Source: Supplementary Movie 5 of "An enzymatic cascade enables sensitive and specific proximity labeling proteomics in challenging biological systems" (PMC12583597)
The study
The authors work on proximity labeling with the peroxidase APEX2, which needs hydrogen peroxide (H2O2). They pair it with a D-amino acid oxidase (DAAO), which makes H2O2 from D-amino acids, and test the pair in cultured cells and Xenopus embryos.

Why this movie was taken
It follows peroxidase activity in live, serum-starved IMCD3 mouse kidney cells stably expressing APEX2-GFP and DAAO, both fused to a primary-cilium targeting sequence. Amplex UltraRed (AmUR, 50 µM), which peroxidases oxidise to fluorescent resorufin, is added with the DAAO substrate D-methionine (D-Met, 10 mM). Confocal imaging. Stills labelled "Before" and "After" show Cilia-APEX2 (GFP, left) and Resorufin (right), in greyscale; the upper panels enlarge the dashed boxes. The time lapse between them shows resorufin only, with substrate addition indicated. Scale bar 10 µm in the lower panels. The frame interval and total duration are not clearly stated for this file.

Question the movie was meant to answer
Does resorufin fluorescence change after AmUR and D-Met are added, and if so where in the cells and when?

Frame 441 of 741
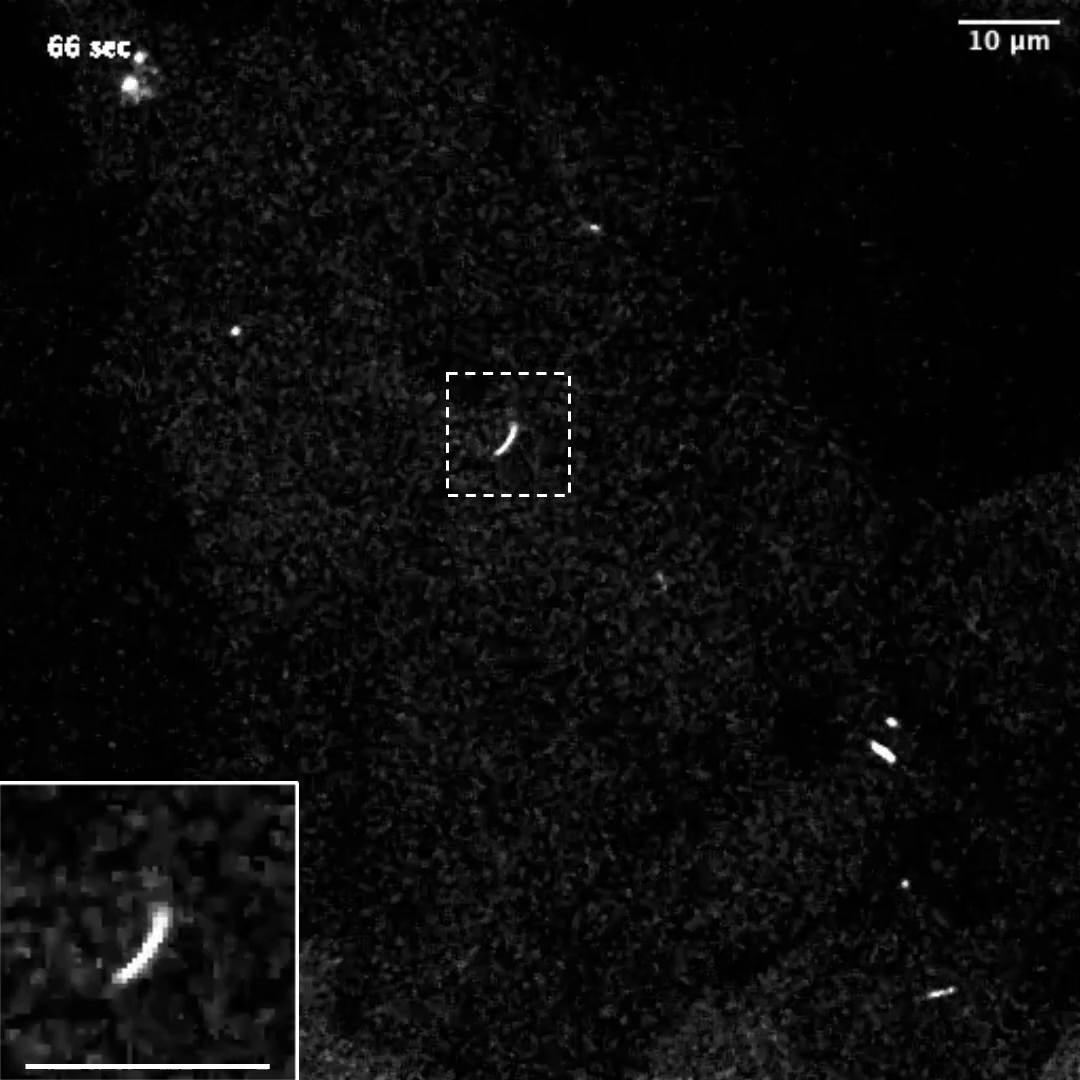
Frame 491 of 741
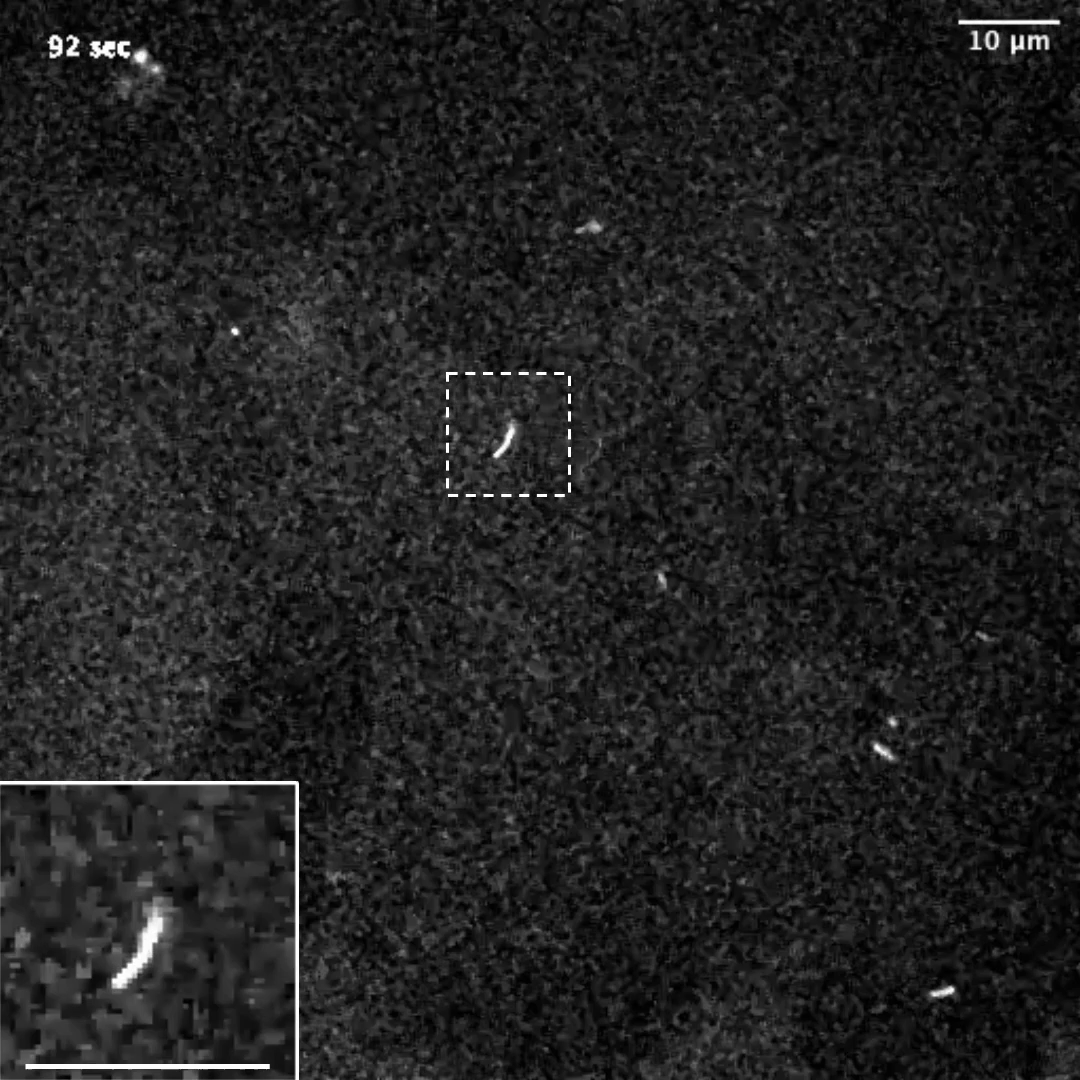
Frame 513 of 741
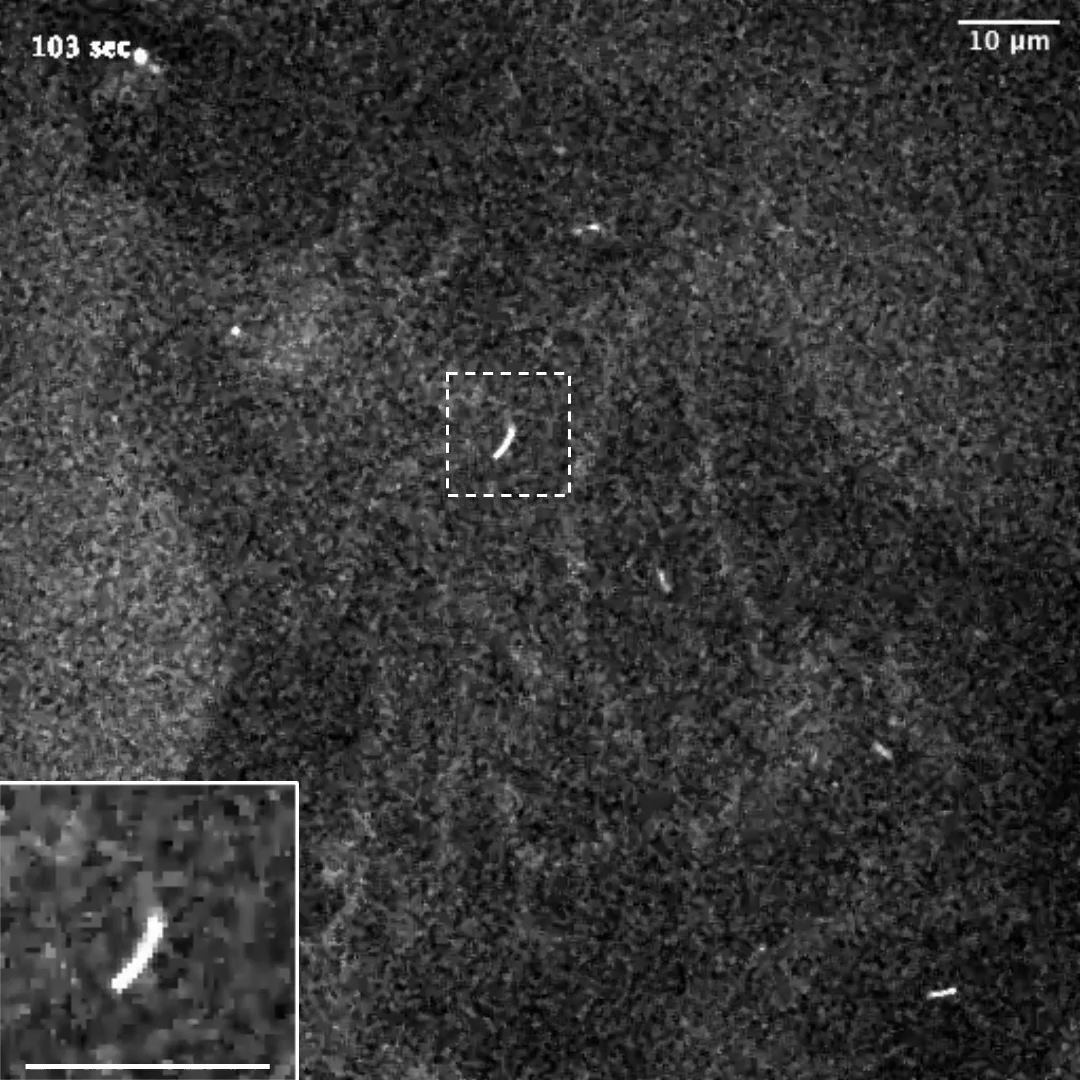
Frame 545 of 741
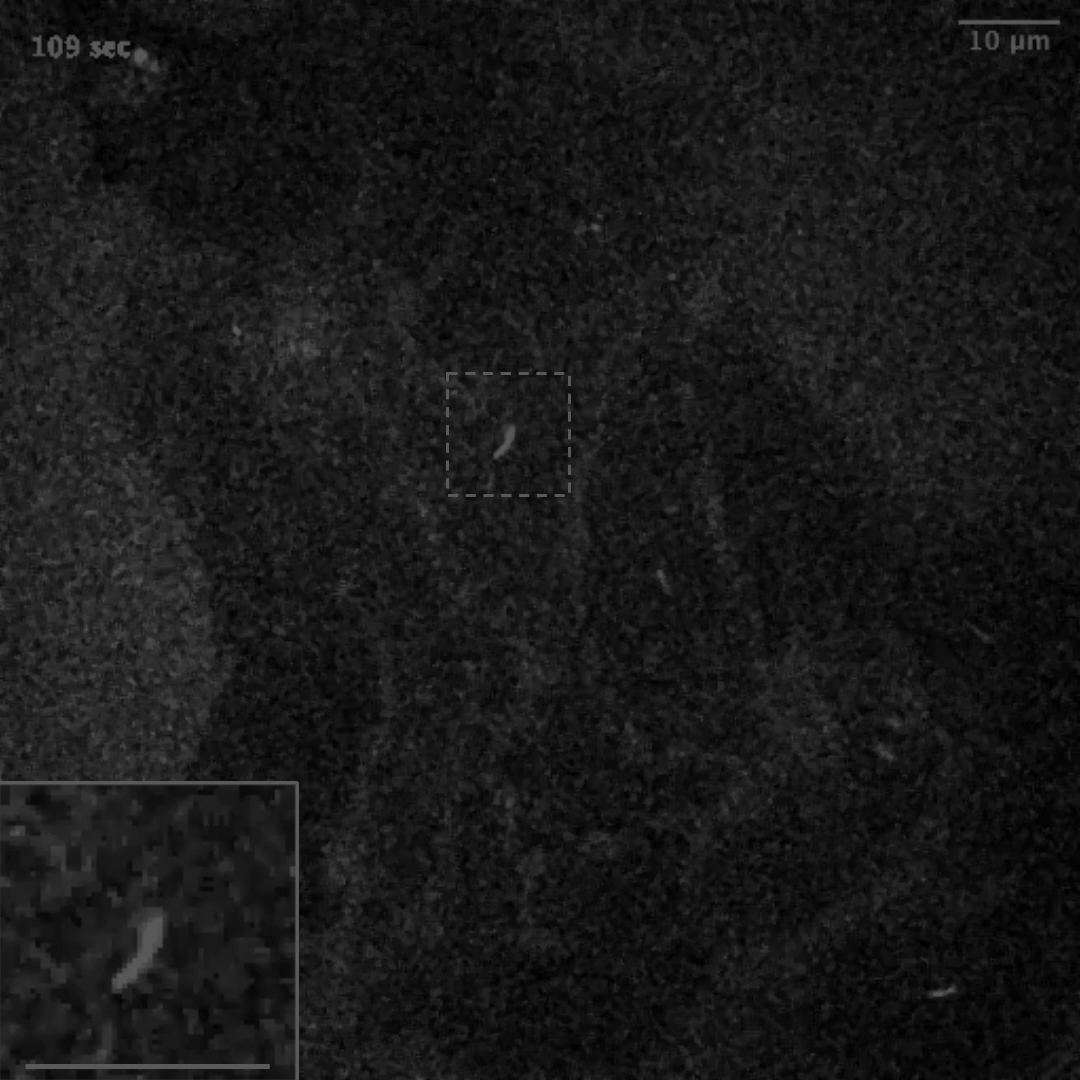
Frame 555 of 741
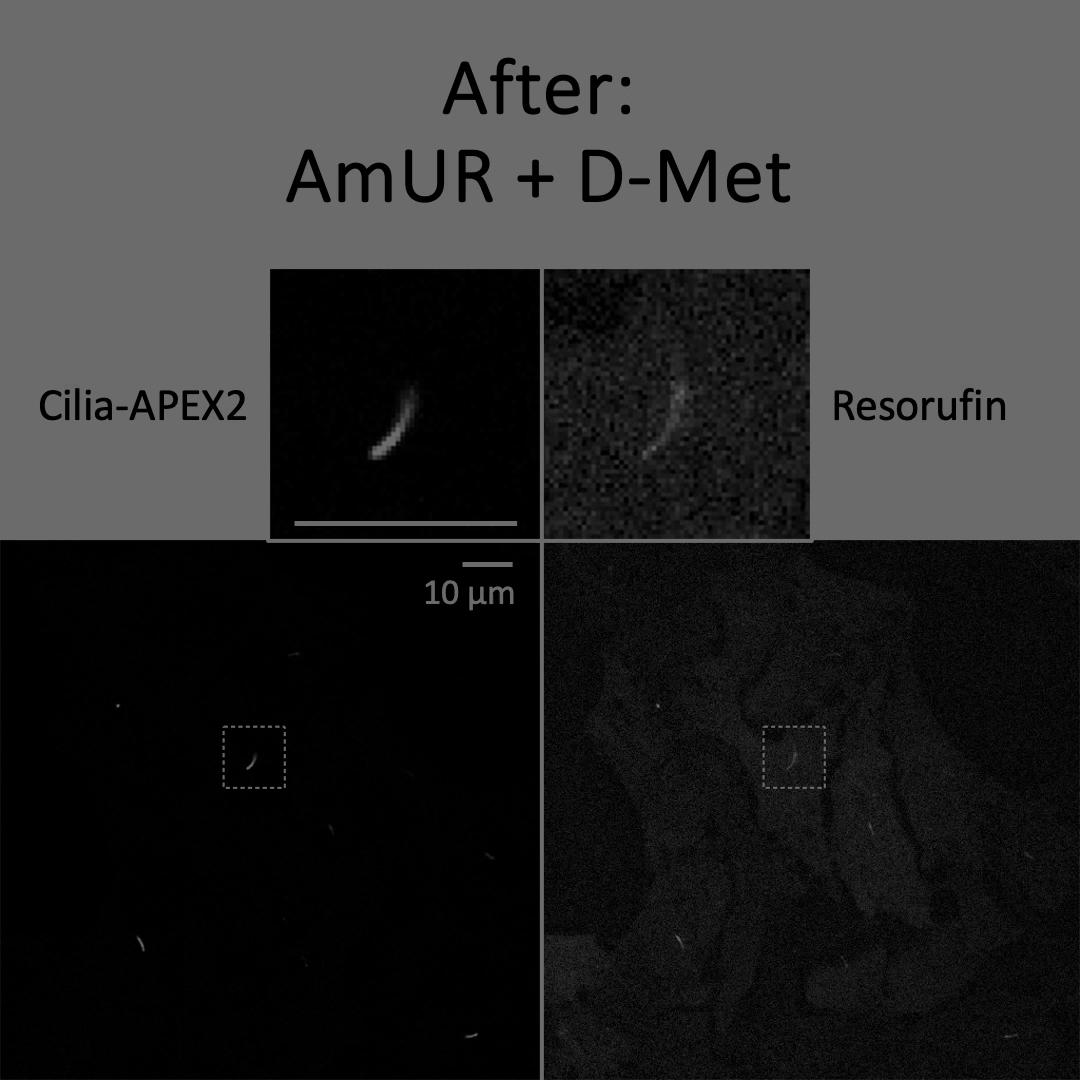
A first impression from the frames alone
The contrast between cells and medium reverses twice: cells brighter, then medium brighter, then cells brighter again. Seen: resorufin haze fills cells while the medium is dark at 60-66 s. The medium overtakes the cells between about 83 and 103 s and outshines them across a sharp edge at 109 s. In the undated 'After' still the cells are again brighter than gaps and medium. Established: passive leak down a gradient cannot lift the medium above the cells that supply it. Inference: there may be two sources, an early one inside cells and a later one outside. The later one could be H2O2 that escapes and oxidises AmUR in the medium, or dye arriving by mixing, with cells later keeping or taking up product. This matters for how local peroxidase labelling is judged with a diffusible dye.

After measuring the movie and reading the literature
Medium outshines cells, then cells outshine medium
In one film meant to show enzyme activity only in cilia, dye appears in cilia, then faintly in whole cells, then fills the surrounding liquid and the gaps between cells until these outshine almost every cell, and in a later still the cells are brighter again, so the late glow does not map where the enzyme works.

What causes the late dye is untested: there is no cell-free well, no AmUR-alone run and no unscanned interval. What is seen is solid for one field.

Movie 5 is offered as proof that D-methionine, through ciliary DAAO, drives peroxidase activity only in cilia. Cilia do light first, at about 13-18 s. A weak haze then fills the cells while the medium stays black: 13 of 13 cells exceed both medium areas. From about 63 s the medium brightens, equals the cells at about 90 s and reaches 1.41 times their level at 108 s. By then the left medium exceeds 13 of 13 cells and the right medium 12 of 13, and 10 of 10 gaps that were dark lines are bright lines. In the undated 'After' still 12 of 13 cells are brighter than both medium areas, with one tie, and all 10 gaps are dark again. The first reader saw correctly, though this last step is one still, perhaps at other settings.

After 84 s, cell light is a constant plus 0.55 times medium light, without delay; the constant and its map match the earlier haze. I read two overlaid pools: an early one tied to cilia and cells, and a late one in the medium that the imaged cells cannot have supplied alone. My first version used a left-before-right delay to argue for dye carried in by flow. That is withdrawn: a black offset in the display explains it, and the medium rises together within half a second. Mixing of pipetted premix remains slightly favoured, since the medium also rises and falls in Movie 4. Light-driven oxidation of AmUR is now close behind; the chemistry is published. Escaped H2O2 used outside the cells is possible but unsupported.

Movie 4, with added H2O2, shows medium above cells from the start: 0 of 12 cell boxes exceed medium at 25 s and 3 of 12 at 114 s. It repeats the bright medium and part of the late return, but not the early cell phase. Bright medium is therefore not specific to DAAO.

The paper does not report this. It calls the signal exclusive to cilia, and Fig. 3d, from a slower dual-channel run, shows dark crops around two cilia to 264 s. Early ciliary onset still supports local activity. The late haze should not be read as a peroxidase map, which agrees with the published warning that this product is highly diffusible. What is left as new is the time course of inversion in one field: a caveat, not new biology.

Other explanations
(a) Light-driven autocatalytic AmUR oxidation: about 30%, raised because the medium rises together across the field. For: fast scanning, accelerating rise, AmUR photooxidises, autocatalysis known for Amplex Red; Fig. 3d at 4.8 s intervals looks dark to 264 s (by eye). Against: medium in Movie 4 fades while scanning continues, although bleaching or overoxidation by H2O2 could also do that. Untested.
(b) H2O2 escaping from DAAO oxidises AmUR in medium: about 8%. For: authors tell reviewers excess H2O2 likely diffuses further in the cilium. Against: no extracellular peroxidase added; Fig. 3d shows no such rise near its cilia. Untested.
(c) Dye leaking from imaged cells as sole source: under 5%; the medium overtakes them. The medium looks brighter near cells (right side early: 11.9 falling to 3.2 outward), which favours this, but gain plus black offset accounts for most of the left-right difference. Dye from other or dead cells in the well: about 10%.
(d) Focus, illumination or display as cause of the first reversal: under 5% (10 of 10 gaps and both medium areas invert). Settings or focus as cause of the second: about 25%.
(e) Early haze from esterase or endogenous peroxidase: undetermined; Amplex Red is cleaved by carboxylesterase.

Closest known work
Nearest, opened: PMC10858230. Same enzyme and probe in live cells; states the AmUR product is highly diffusible, limiting spatially resolved detection, and that AmUR photooxidises. Left as new: only the time course of contrast inversion, in one field.
PMC7954804, opened: autocatalytic photooxidation of Amplex Red in wells, no cells.
PMC4708625, opened: carboxylesterase makes resorufin from Amplex Red without H2O2; relevant to early haze, not the medium.
No report of this reversal appeared in searches.

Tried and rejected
Withdrawn from my first version: the left-before-right delay as evidence for a mixing front. A model with black offset fits better with lag 0-0.5 s; in Movie 4 the half-rise in 10 medium patches is also nearly simultaneous, 19.3-22.3 s.
Rejected: display scaling for the first reversal; misregistration of the still (best shift zero); slow uptake for the late cell rise.
Weak or not done: Movie 4 'After' still did not register (best correlation 0.14); Fig. 3d background judged by eye because image files were not available to scripts.
Went against the reading: right medium does not exceed cell c1; one cell ties with the left medium in the still; Movie 4 lacks the first phase.

